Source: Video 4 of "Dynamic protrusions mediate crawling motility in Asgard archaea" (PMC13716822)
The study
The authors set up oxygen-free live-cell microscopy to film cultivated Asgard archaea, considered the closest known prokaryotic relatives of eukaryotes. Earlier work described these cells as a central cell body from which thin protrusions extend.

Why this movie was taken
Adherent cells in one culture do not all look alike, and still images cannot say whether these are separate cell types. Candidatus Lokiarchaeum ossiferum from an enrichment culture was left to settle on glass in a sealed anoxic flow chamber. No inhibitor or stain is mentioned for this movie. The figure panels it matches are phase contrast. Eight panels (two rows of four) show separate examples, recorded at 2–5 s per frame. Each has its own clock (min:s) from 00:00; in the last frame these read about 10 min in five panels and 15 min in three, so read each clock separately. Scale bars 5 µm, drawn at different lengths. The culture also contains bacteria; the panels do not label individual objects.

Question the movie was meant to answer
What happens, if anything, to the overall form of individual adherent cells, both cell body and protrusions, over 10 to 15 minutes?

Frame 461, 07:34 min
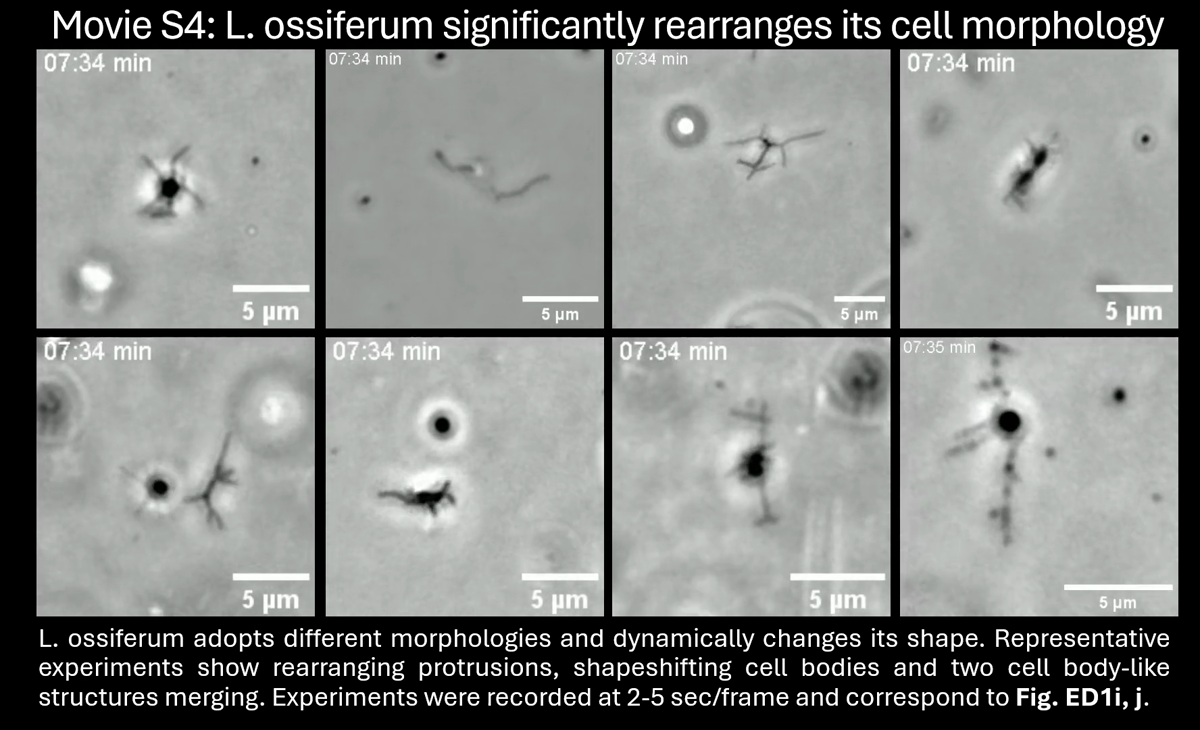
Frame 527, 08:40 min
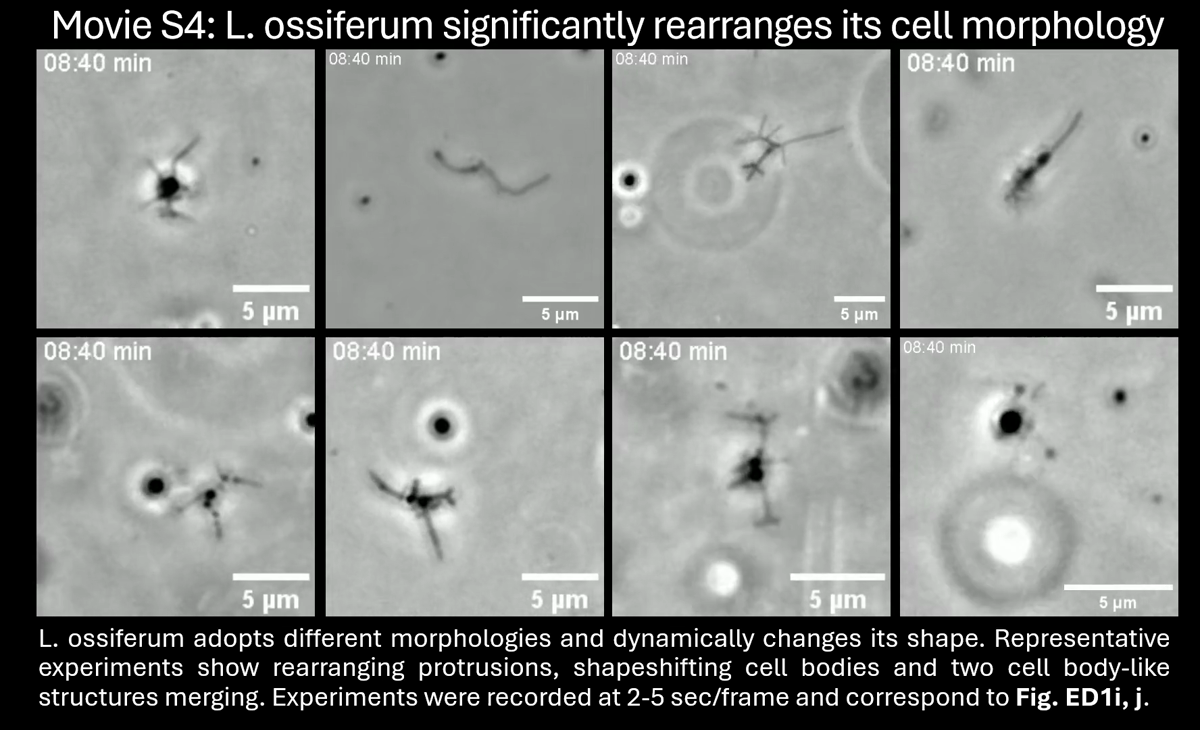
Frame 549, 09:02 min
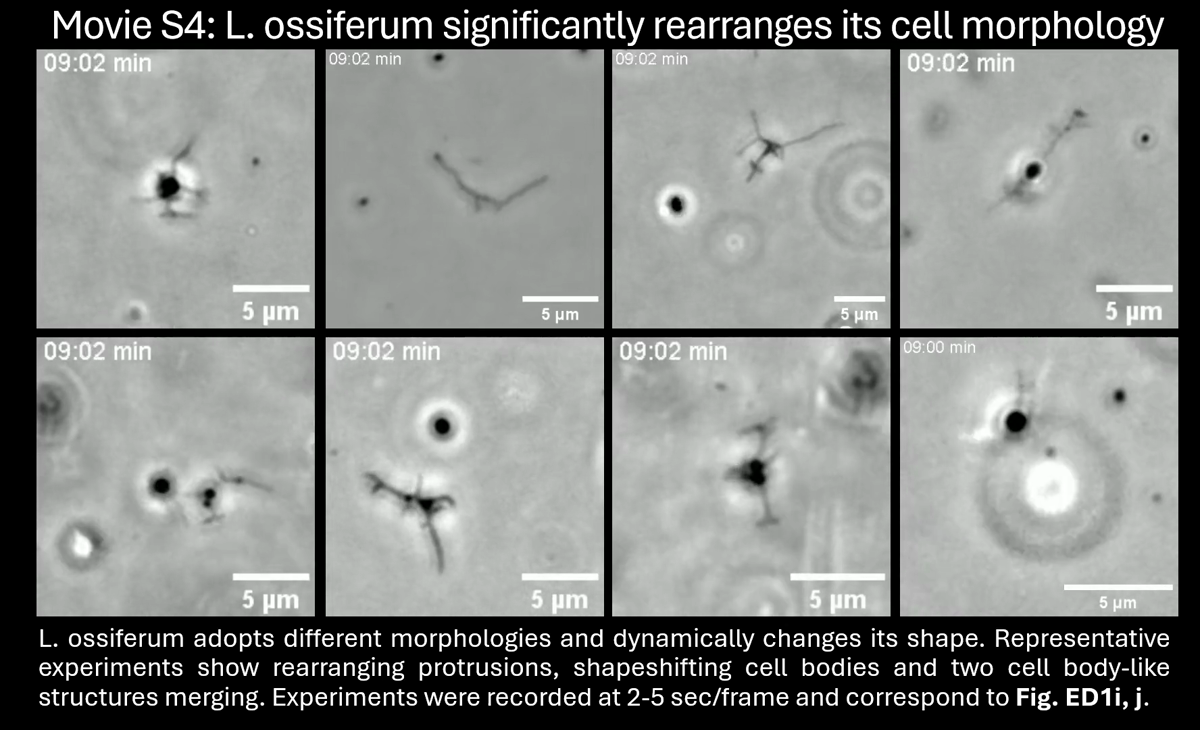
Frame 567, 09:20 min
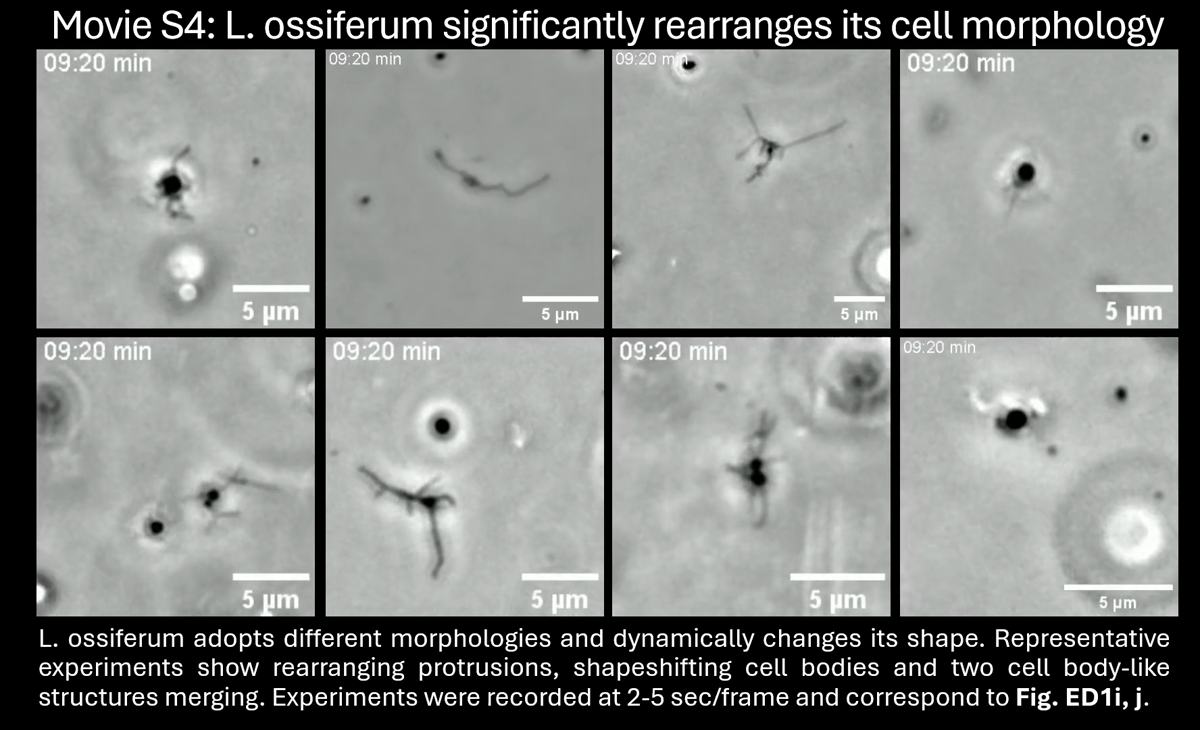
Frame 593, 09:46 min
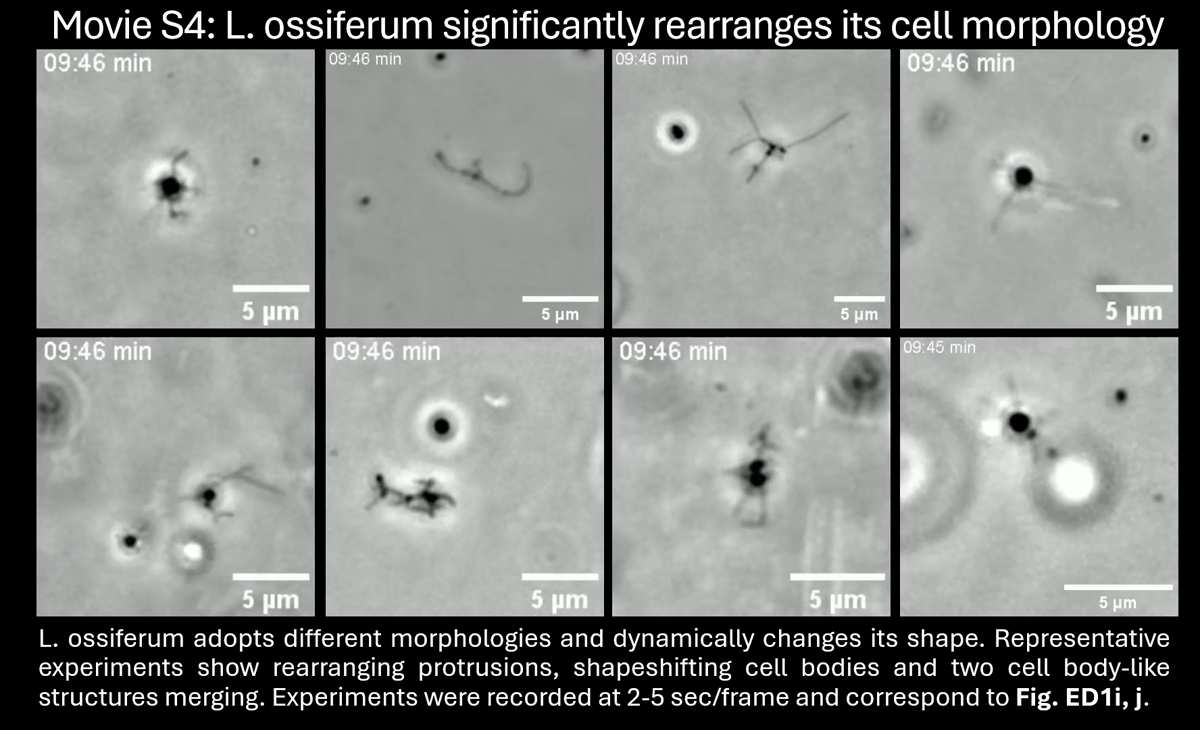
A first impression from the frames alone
Beading and body rounding come shortly before lift-off in three separate cells. Seen: the last cell rounds up and its upper and lower arms bead within about 20 s, then those arms curl out of focus. The paired-swelling cell has a beaded long arm at 08:58, a round body at 09:02 and a lifted arm soon after. The slender cell has a beaded arm and compact body before its body starts bobbing through focus. All three later show smooth arms or an in-focus body again. Inference: this could be a recurring state in which arm support and adhesion fall together while cytoplasm gathers, a reversible partial detachment. Three cells selected for display are few, and the forked and knotted cells bead without clear lift-off. Tilt could also make a tube look uneven.

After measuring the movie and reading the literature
Archaeal arms bead before lifting in two cells
In two of eight filmed Asgard archaeal cells, smooth thin arms turned within about 2 to 15 seconds into what look like strings of beads, left the focal plane roughly 10 to 40 seconds later and smooth arms were seen again afterwards, but other arms lifted without beading and the cause is untested.

Ca. Lokiarchaeum ossiferum holds glass with thin branched arms. The first reader proposed that arms bead and bodies round shortly before lift-off in three cells, as a recurring reversible state. The tests that would establish this, height above the glass, an actin or membrane signal and unselected cells, cannot be run here. Two that could be run came out against it: the order fails in one of the three cells, and no repeat was found in 0 of 5 other movies, coarsely sampled.

What remains is two cells of eight panels. In the last cell the upper and lower arms are smooth with side stubs until 07:15 and beaded by about 07:30. The lower arm's thin parts fall from depth 0.20 to 0.07 while its beads darken, at 0.7-1.3 um spacing, and a background spot stays sharp. The arms leave focus by 08:10; smooth arms grow back over several minutes. The body stays in focus and was already compact, so here the arms lift, not the cell, and rounding is slight. In the paired cell the arm goes from smooth to beaded between 08:56 and 08:58, as the body collapses from aspect ratio 6.6 to 1.7 by 09:00; the arm fades about 12 s later and is smooth and in focus at 09:36.

The slender cell does not fit: parts leave focus at 10:22-10:46, before the arm crumples. Smooth arms also lift without beading in the last cell and in Videos 3, 10 and 11.

Other measurements weaken the case. An automatic bead count did not single out the events. Branch nodes made the last cell's arm as uneven before the event. Its summed depth nearly halved with no steady body gain, so flow into the body is not shown and partial defocus is possible. The smooth control in Video 3 gave unreliable low values in its later frames. The paired arm shows neck thinning but no measured bead darkening.

A pearling-like tube change is the best reading of these two arms, at about 60%. Release of a stretched anchorage or loss of inner support could cause it; these data do not separate them.

The source paper reports rounding, retraction and detachment, and a referee described buckling, spring-like arms. Its Extended Data Fig. 1i,j could not be opened and may show beads. Constricted, bulbous arms were known from still images (PMC9834061). The new part is rapid, reversible onset in two live cells.

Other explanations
For the beaded look: (1) side branches seen end-on or branch nodes, about 20% as main cause. For: stubs at 06:50-07:15, one bead at a former branch point, high variation before the event, bead count not selective. Against: beads also arise between branch points and necks thin to about a third; the paired arm changes within 2 s. (2) Tilt or undulation through focus, about 20%. For: no z-stack, summed depth of the lower arm nearly halves, both arms later leave focus. Against: dark beads persist about 40 s without bright gaps; the background spot is steady; the lifted paired arm looks smoothly bright. For the cause, if real: (3) elastic release of an anchored, stretched cell. For: collapse within 4 s and, by eye, outward extension of the paired arm; a referee likened arms to adhesive springs. Against: nothing measured separates it from loss of support. (4) Stress from light or oxygen, about 15%. For: authors accept that cells are probably stressed. Against: active smooth arms return. For the link: (5) coincidence of two frequent events. For: lift without beading is common (last cell 05:10, 05:30; other movies) and only 2 events are counted. Against: tight timing in the paired cell.

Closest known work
Nearest opened: PMC9834061 (keyword passages): fixed and frozen Ca. L. ossiferum protrusions have frequent constrictions, blebs and bulbous expansions, with filaments crossing constrictions. Same irregular tubes; what is left as new is only their fast appearance and reversal in live cells, in two cells. PMC13716822 (source, opened): rounding, fast retraction and detachment; no beading passage found. Abstract only: PMC11316595 (chains of blebs and protrusions in a related archaeon, static), PMC11706780 (axon pearls explained by membrane mechanics, other organism), PMC4490561 (beaded protrusions of dying monocytes that shed beads; here cells recover). Classic reversible pearling after actin disruption is from memory; the search did not return it, so it is only a lead.

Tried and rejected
Annulus bead counter on five panels: confounded by branch nodes. Ridge bead fraction in the last cell: contaminated once arms leave focus. Fixed-bead test in the slender cell: too few and variable peaks, no conclusion. Smooth-arm control, Video 3 left: p10/p50 0.76-0.83 at frames 241-301, but 0.25-0.57 at 313-385, as low as the beaded arm; the traced extent jumped from 130 to 151-169 px while the arm looks smooth, so I judge it a tracing fault, but the control fails there and p10/p50 alone is not specific. Swinholide A wells: wavy or floppy arms, no convincing pearling in enlarged wells; onset of treatment not filmed, so this is weak evidence against simple actin loss.

